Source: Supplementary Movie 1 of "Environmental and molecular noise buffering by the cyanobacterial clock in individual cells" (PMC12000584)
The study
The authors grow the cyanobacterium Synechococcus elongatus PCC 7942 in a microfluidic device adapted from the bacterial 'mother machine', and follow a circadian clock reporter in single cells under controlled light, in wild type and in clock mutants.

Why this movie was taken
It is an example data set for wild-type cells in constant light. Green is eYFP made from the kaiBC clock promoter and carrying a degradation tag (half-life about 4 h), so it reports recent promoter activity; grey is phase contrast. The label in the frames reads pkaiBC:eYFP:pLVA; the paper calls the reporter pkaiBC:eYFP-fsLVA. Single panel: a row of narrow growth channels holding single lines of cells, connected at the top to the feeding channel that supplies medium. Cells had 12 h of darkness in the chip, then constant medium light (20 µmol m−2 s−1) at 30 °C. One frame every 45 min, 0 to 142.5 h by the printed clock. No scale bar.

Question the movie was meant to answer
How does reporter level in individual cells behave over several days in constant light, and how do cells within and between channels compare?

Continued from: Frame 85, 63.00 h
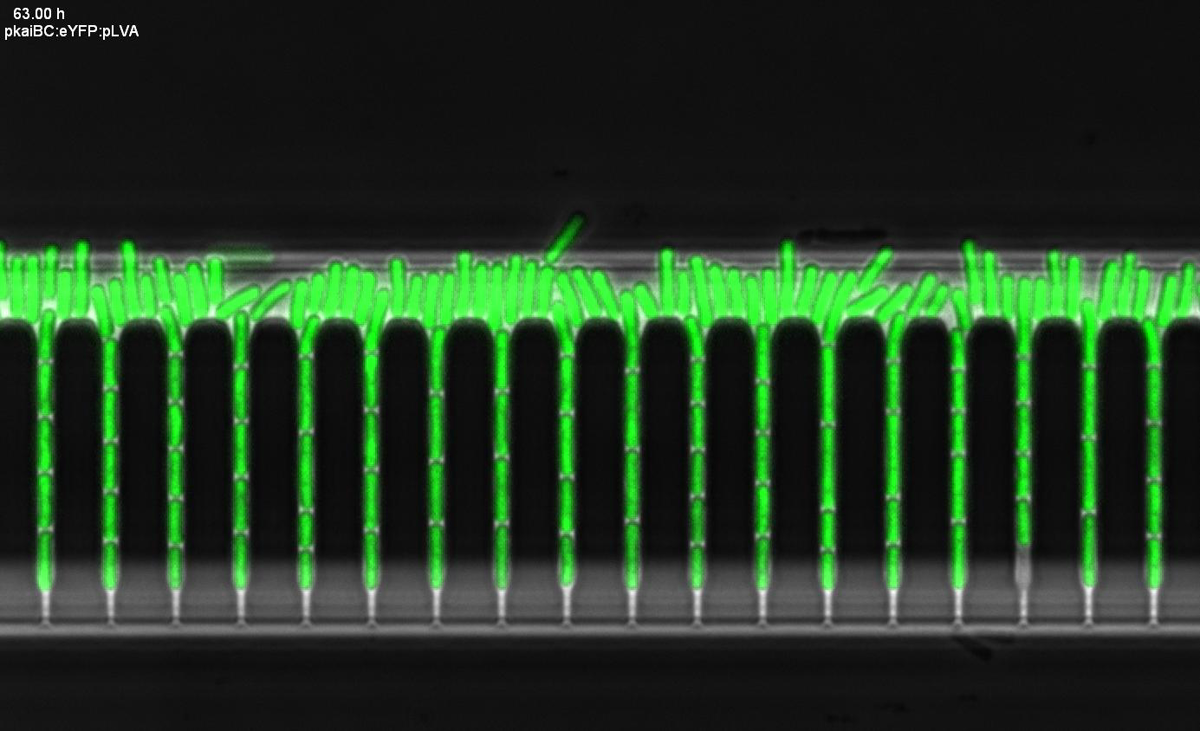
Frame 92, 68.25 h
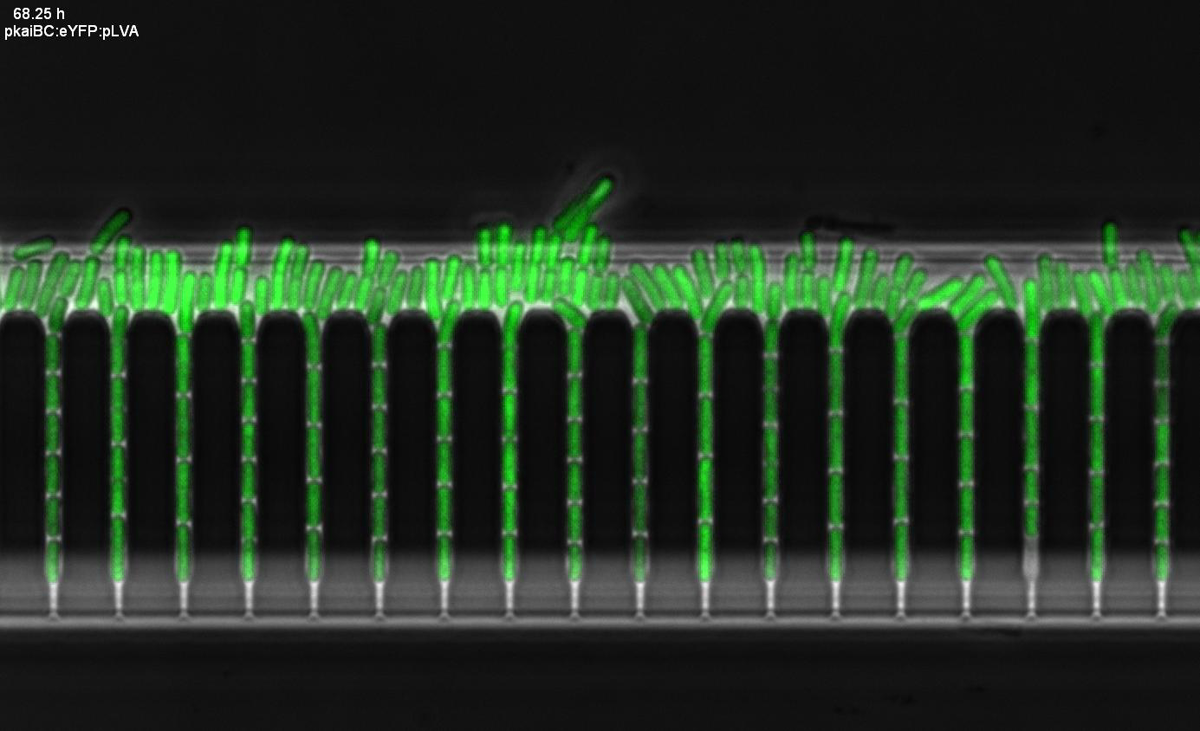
The cells have passed a third reporter peak and are clearing eYFP again. Levels hold through about 64.5 h in most lines, drop by 66 h and keep falling to 68.25 h. Earlier declines became clear near 18 h and 42 h, so three falls are now spaced about 24 h apart without obvious damping. RpaA drive on the kaiBC promoter has probably weakened, leaving proteolysis and dilution to dominate.

The differences between lines reappear, as expected if the late lines had caught up only in level and the clocks had not resynchronised. One line begins to fade by 63.75 h and is among the dimmest at 68.25 h, while the next channel remains bright. Since these neighbours share light and medium, an inherited phase offset is likelier than a local environmental difference, though amplitude may contribute. Mouth cells differ in clusters, with bright groups near some bright lines, probably because they include recently expelled relatives. The dead basal cell remains dark.

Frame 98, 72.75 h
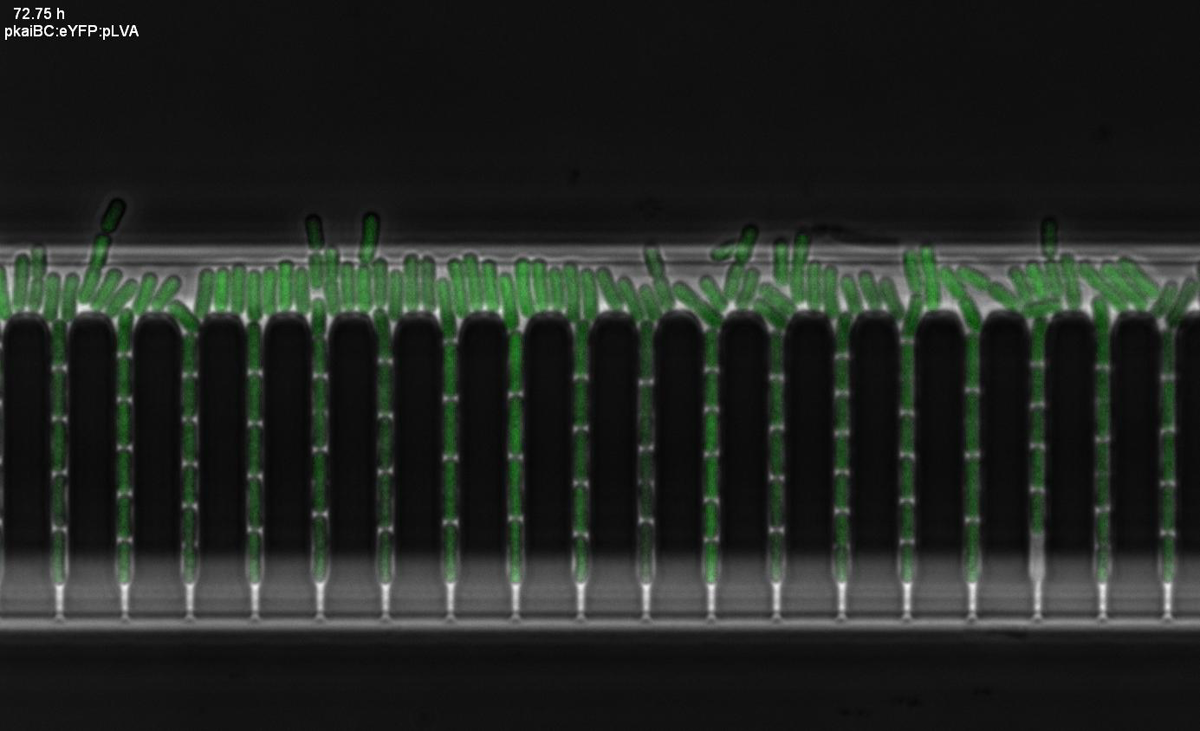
The cells are still clearing eYFP and are nearing a fourth trough, so the kaiBC promoter is probably close to its weakest drive. Every line dims steadily from 68.25 to 72.75 h, and none turns upward yet. Troughs near 28.5 and 53 h would put the next low four to five hours ahead.

Lines now look more alike, but this need not mean their clocks have converged. When synthesis is low, proteolysis and dilution remove a constant fraction, here a little over 20% per hour, so absolute differences shrink while ratios persist. The brightest line still holds about three times the eYFP of the dimmest, which at this rate of loss corresponds to a lag of about 4 h, and the two passed the same level about 4 h apart. The order also holds: late-clearing lines stay brightest and early-clearing lines dimmest. Amplitude differences could contribute, so the next onset is the better test.

Bright mouth clusters fade, partly because some of their cells are carried away. The dead basal cell stays dark.

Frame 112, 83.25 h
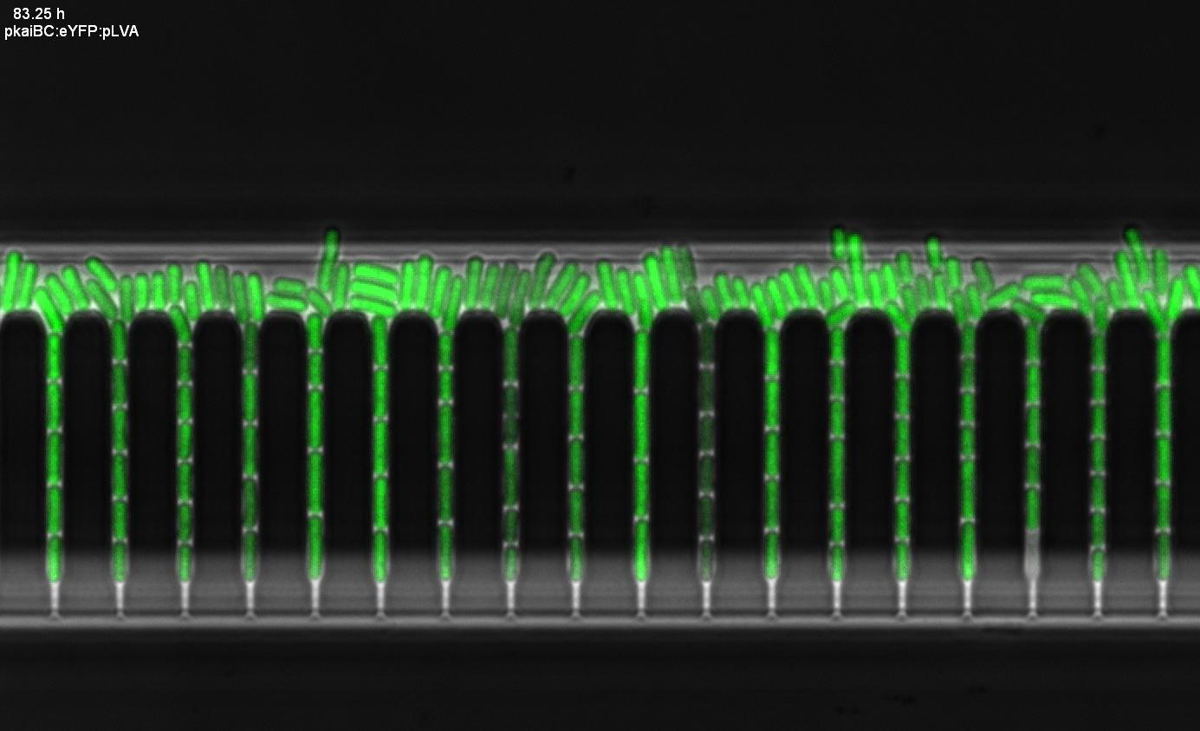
The clocks have begun a fourth round of kaiBC expression, and this onset favours phase offsets over amplitude differences. The cells reach their dimmest around 76.5 to 78 h. The earliest lines rise clearly by 79.5 h, most climb by 81.75 h, and nearly all are bright by 83.25 h, so the cycle still repeats about every 24 h without obvious damping.

The line that had cleared most eYFP by 72.75 h is among the first to rise. The line in the very next channel, among the brightest then, is only faintly positive at 83.25 h; another bright late-clearing line also lags. The extremes now differ by nearly 5 h, against about 3 h at the previous onset. Neighbours sharing light and medium show no sign of pulling each other into phase, which suggests independent clocks drifting apart. Line-mates still rise broadly together, and dim mouth clusters near the late lines are probably their expelled relatives. The dead basal cell remains dark.

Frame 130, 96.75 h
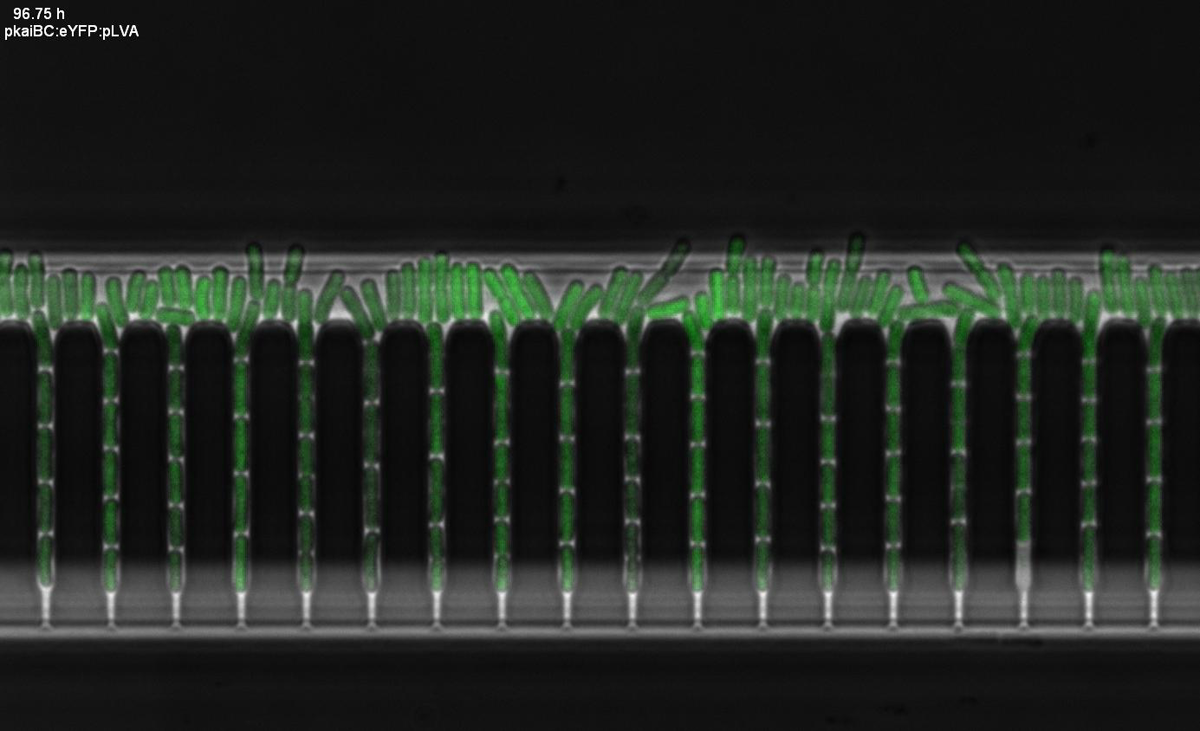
The cells complete a fourth reporter peak and fall back toward a trough, with phase offsets carried right through the cycle. All living lines are bright by 87.75 h; the earliest fade by 90 h, most by 92.25 h, and all are low by 96.75 h. Declines therefore still recur about every 24 h without obvious damping, probably as KaiC dephosphorylates and RpaA drive weakens.

The line that was only faintly positive at 83.25 h catches up, then stays the brightest at 92.25 h and 96.75 h, while its early neighbour is already fading at 90 h. The second late line also clears late, and another early riser is now the dimmest. Late rise followed by late fall argues against weak expression and fits a lag between 4 and 5 h. This supports uncoupled clocks, but shows no clear further drift within this cycle.

The dim mouth cluster beside the second late line gives way to a bright one at 90 h, probably its expelled relatives sharing the delay. The dead basal cell remains dark.

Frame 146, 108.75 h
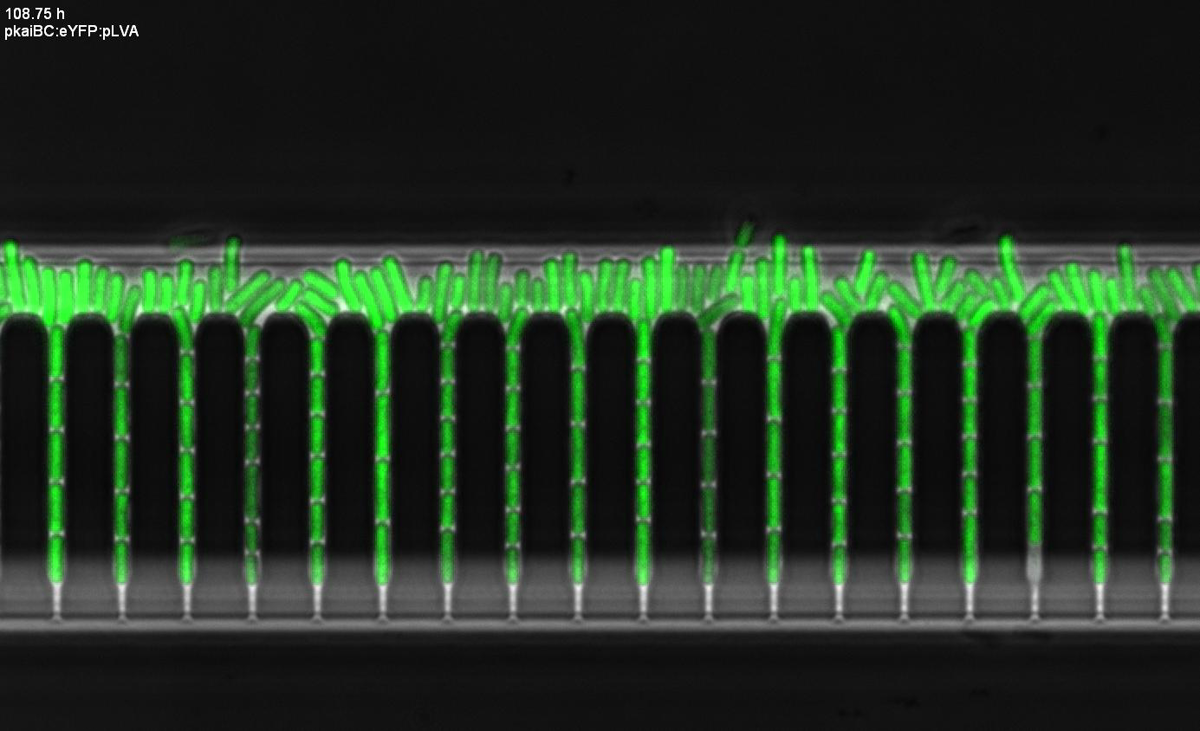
The clocks have entered a fifth round of kaiBC expression, and the phase order largely carries through another trough. eYFP falls to its minimum around 100.5 to 102.75 h. One line and its mouth cells brighten slightly by 102.75 h, three lines are clearly on by 105 h, and most follow by 106.5 to 108.75 h. The earliest onset again comes about 24 h after the last, without obvious damping, probably as KaiC rephosphorylates and restores RpaA drive.

The two lines that were brightest at 96.75 h are now the dimmest, while the early neighbour of one is among the first to rise. Having swapped order again, they are delayed rather than weak expressers. They reach at 108.75 h roughly what the earliest line passed before 105 h, so the lag is 4 to 5 h, little changed from the previous cycle. The order is not fixed, though: a line that was among the earliest at the second and third onsets is now the third latest, as expected if each lineage's phase wanders.

Most line-mates still rise together, and dim mouth cells sit beside one late line, probably its relatives. The dead basal cell stays dark.

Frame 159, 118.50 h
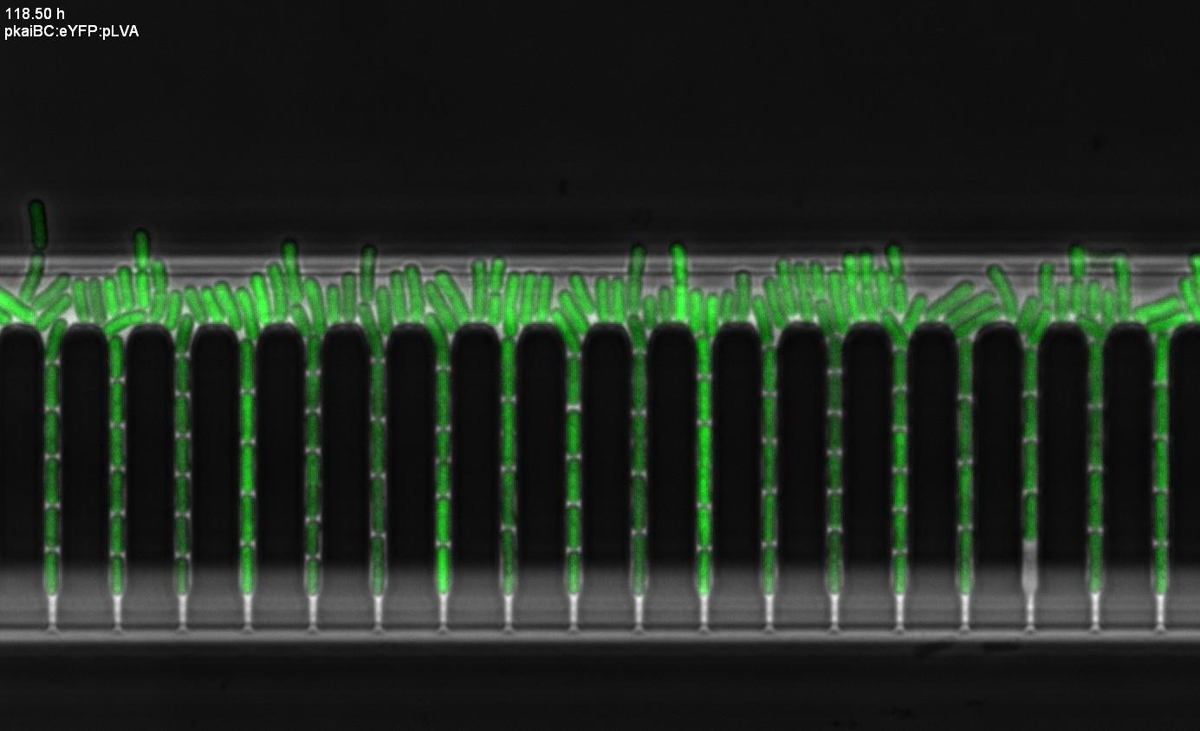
The cells pass a fifth reporter peak and are clearing eYFP again, with the phase order still intact. The late lines catch up, so all living lines are bright by 111.75 h, though the slowest is still climbing. One early riser fades by 114 h, many follow by 115.5 to 117 h, and most are moderately dim by 118.50 h. The decline again comes about 24 h after the last, without obvious damping, probably as RpaA drive on the kaiBC promoter weakens.

The two lines that were dimmest at 108.75 h are now among the brightest, while their early neighbours are dim. The latest line crosses the same level 4.5 to 5 h after the earliest, so the largest lag has hardly changed, with no sign of coupling.

Line-mates are less uniform in places. In one line the upper cells now outshine the basal ones after lagging them by about an hour during the rise, so they are late in both directions. In another, the basal cells stay bright while the cells above fade some 2 to 3 h sooner. Their clocks may be diverging. The dead basal cell remains dark.

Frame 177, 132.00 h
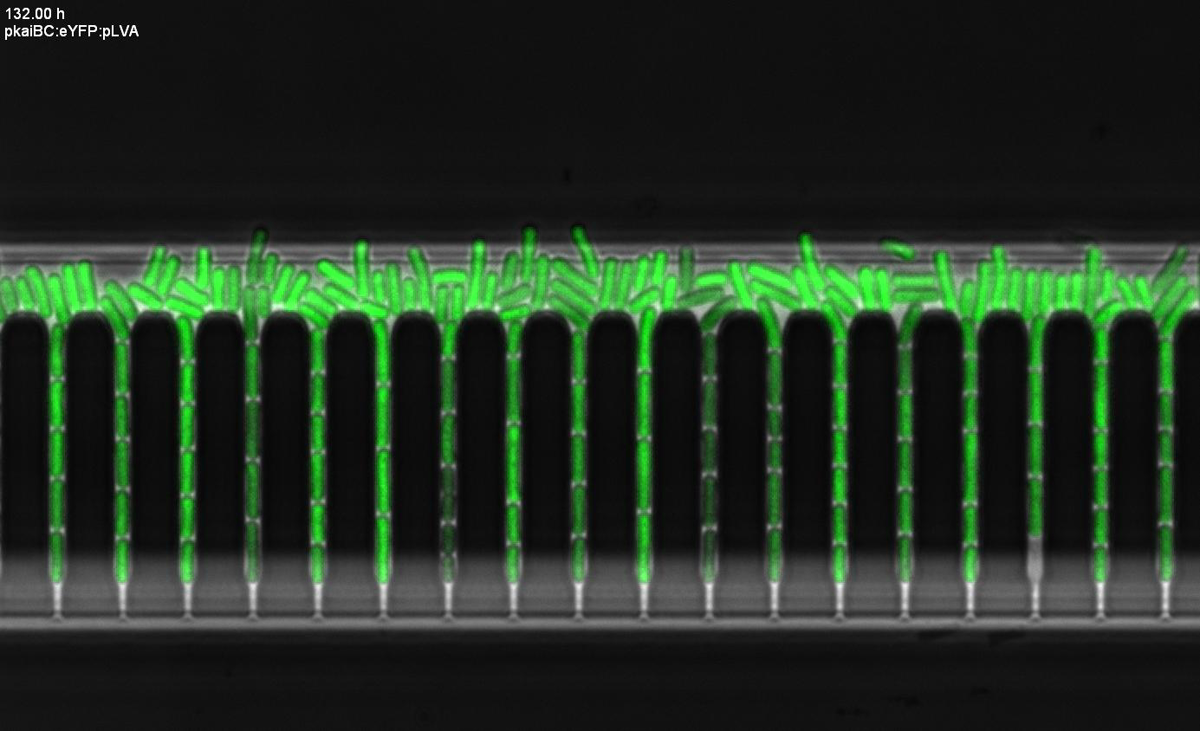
The clocks have begun a sixth round of kaiBC expression, and most phase offsets carry through another trough. Cells clear eYFP to a minimum around 125 to 128 h in most lines; the earliest lines turn first and brighten slightly by 127.5 h, several are strong by 129.75 h, and most are by 132 h. The onset again comes about 24 h after the last, without obvious damping.

The three lines that were brightest at 118.50 h are now among the dimmest, while lines already dim then, including immediate neighbours of two of them, are strongly on. At 132 h the slowest cells roughly match the earliest line at 127.5 h, so the lag remains nearly 5 h. One of the earliest risers had been among the late lines at the second and third onsets, so lineages keep changing places.

Divergence within a line is now clearer: in one late line the basal cells, which outshone their upper line-mates during the fall, trail them by almost 4 h in this rise. Late fall followed by late rise suggests that relatives' clocks also drift slowly apart, despite inheritance and contact. The dead basal cell stays dark.

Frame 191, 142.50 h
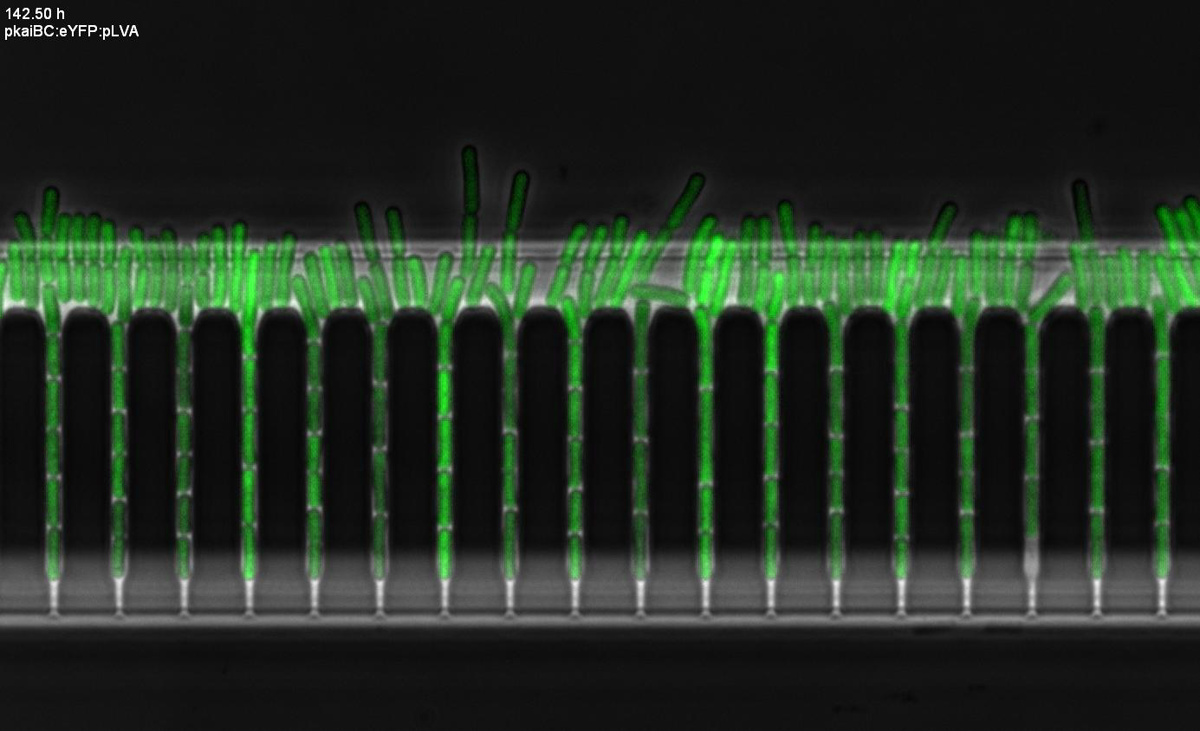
The cells complete a sixth reporter peak and start clearing eYFP, ending the movie with the rhythm intact. Late lines catch up by 135.75 to 137.25 h, a few early lines fade by 138.75 h, many by 141 h, and most by 142.50 h. This decline again comes about 24 h after the last, without obvious damping, probably as KaiC dephosphorylates and RpaA drive weakens.

Phase order swaps once more: several lines dimmest at 132 h are now the brightest, while a very bright line then is now dim beside one of them. The latest lines remain at least as bright as the earliest were at 138.75 h, so the lag is still probably about 4 h or more. Together, the cycles fit self-sustained clocks aligned by darkness and then drifting slowly, without visible coupling. Bright mouth clusters beside late lines are probably their relatives.

In the line with late basal cells, all cells are still fairly bright, but the upper ones have lost about 40% of their eYFP since 139.5 h and the basal ones only about 20%, which is the order a basal delay predicts; the fall is too incomplete to be sure. The dead basal cell never cycles.

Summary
Each Synechococcus cell carries its own circadian clock. From other work, KaiC phosphorylation rises with KaiA and falls once KaiB sequesters KaiA; SasA and CikA relay this phase to RpaA, which drives kaiBC expression toward dusk. Proteolysis and growth dilution clear eYFP, so the reporter trails promoter activity.

After the dark period, cells first lost eYFP, probably carried over from dusk, reaching a shallow trough at 6 to 7 h. They then completed six reporter peaks in constant light, near 15, 39, 63, 88, 112 and 137 h, each followed by a fall; the troughs between them were about four times deeper than the first. Cycles recurred about every 24.4 h without obvious damping, although display saturation could hide modest amplitude changes.

Lines began nearly in phase, then separated: the gap between the earliest and latest was about 2 to 3 h through the second cycle, 3 h at the third onset and nearly 5 h from the fourth onset on. Growing lines kept pushing cells out of their mouths, while a dead basal cell stayed dark.

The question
Reporter level in individual cells rises and falls about every 24 h for nearly six days. The movie shows this clearly: cells are low at 21.75 and 96.75 h, high at 63.00 h, and falling unevenly at 142.50 h. The fuller sequence establishes repeated rises and falls, which these few frames alone cannot.

The comparison is answered partly. Line-mates mostly stay alike, as expected if daughters inherit clock phase (known in Synechococcus, PMC8064755), whereas neighbouring channels differ in phase by hours, most visibly at 83.25, 118.50 and 142.50 h. Late risers also clear late, arguing against amplitude alone, and adjacent lines show no tendency to share phase. Averaged line by line, periods run from about 23.6 to 25.2 h. Saturation and the lack of single-cell tracks leave individual periods, amplitudes and coupling strength unmeasured.

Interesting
1. Relatives diverged within several lines. Upper cells in two late lines trailed those below by an hour or more at the third onset; later, upper cells of one line were late in both the fifth rise and the fifth fall, and basal cells of another were late by 2 to 3 h in the fifth fall and almost 4 h in the sixth rise. Inherited clock states may drift apart over generations, or position may alter timing; opposite senses in different lines favour drift. Moderate confidence. Track lineages and compare phase difference with time since common ancestor and with channel position.

2. The largest lag stopped growing after about 83 h, but this is not evidence of coupling. The spread across lines kept rising, from a standard deviation of about 0.6 h at the first onset to 1.4 h at the sixth, and lines changed places: order predicts the next cycle well but is much weaker three cycles on. Random phase drift of independent clocks fits best; small fixed period differences could add. Moderate confidence, from only eighteen lines. Compare the growth of variance in many lines with uncoupled simulations.

3. Several cells lost signal abruptly within the first few hours, suggesting lysis after dark-to-light transfer, and no further full-length cell within the lines was found dark at later peaks. Handling damage is an alternative. Moderate confidence in death, low in cause. Vary dark duration and light intensity while using a viability dye, with continuously lit controls.

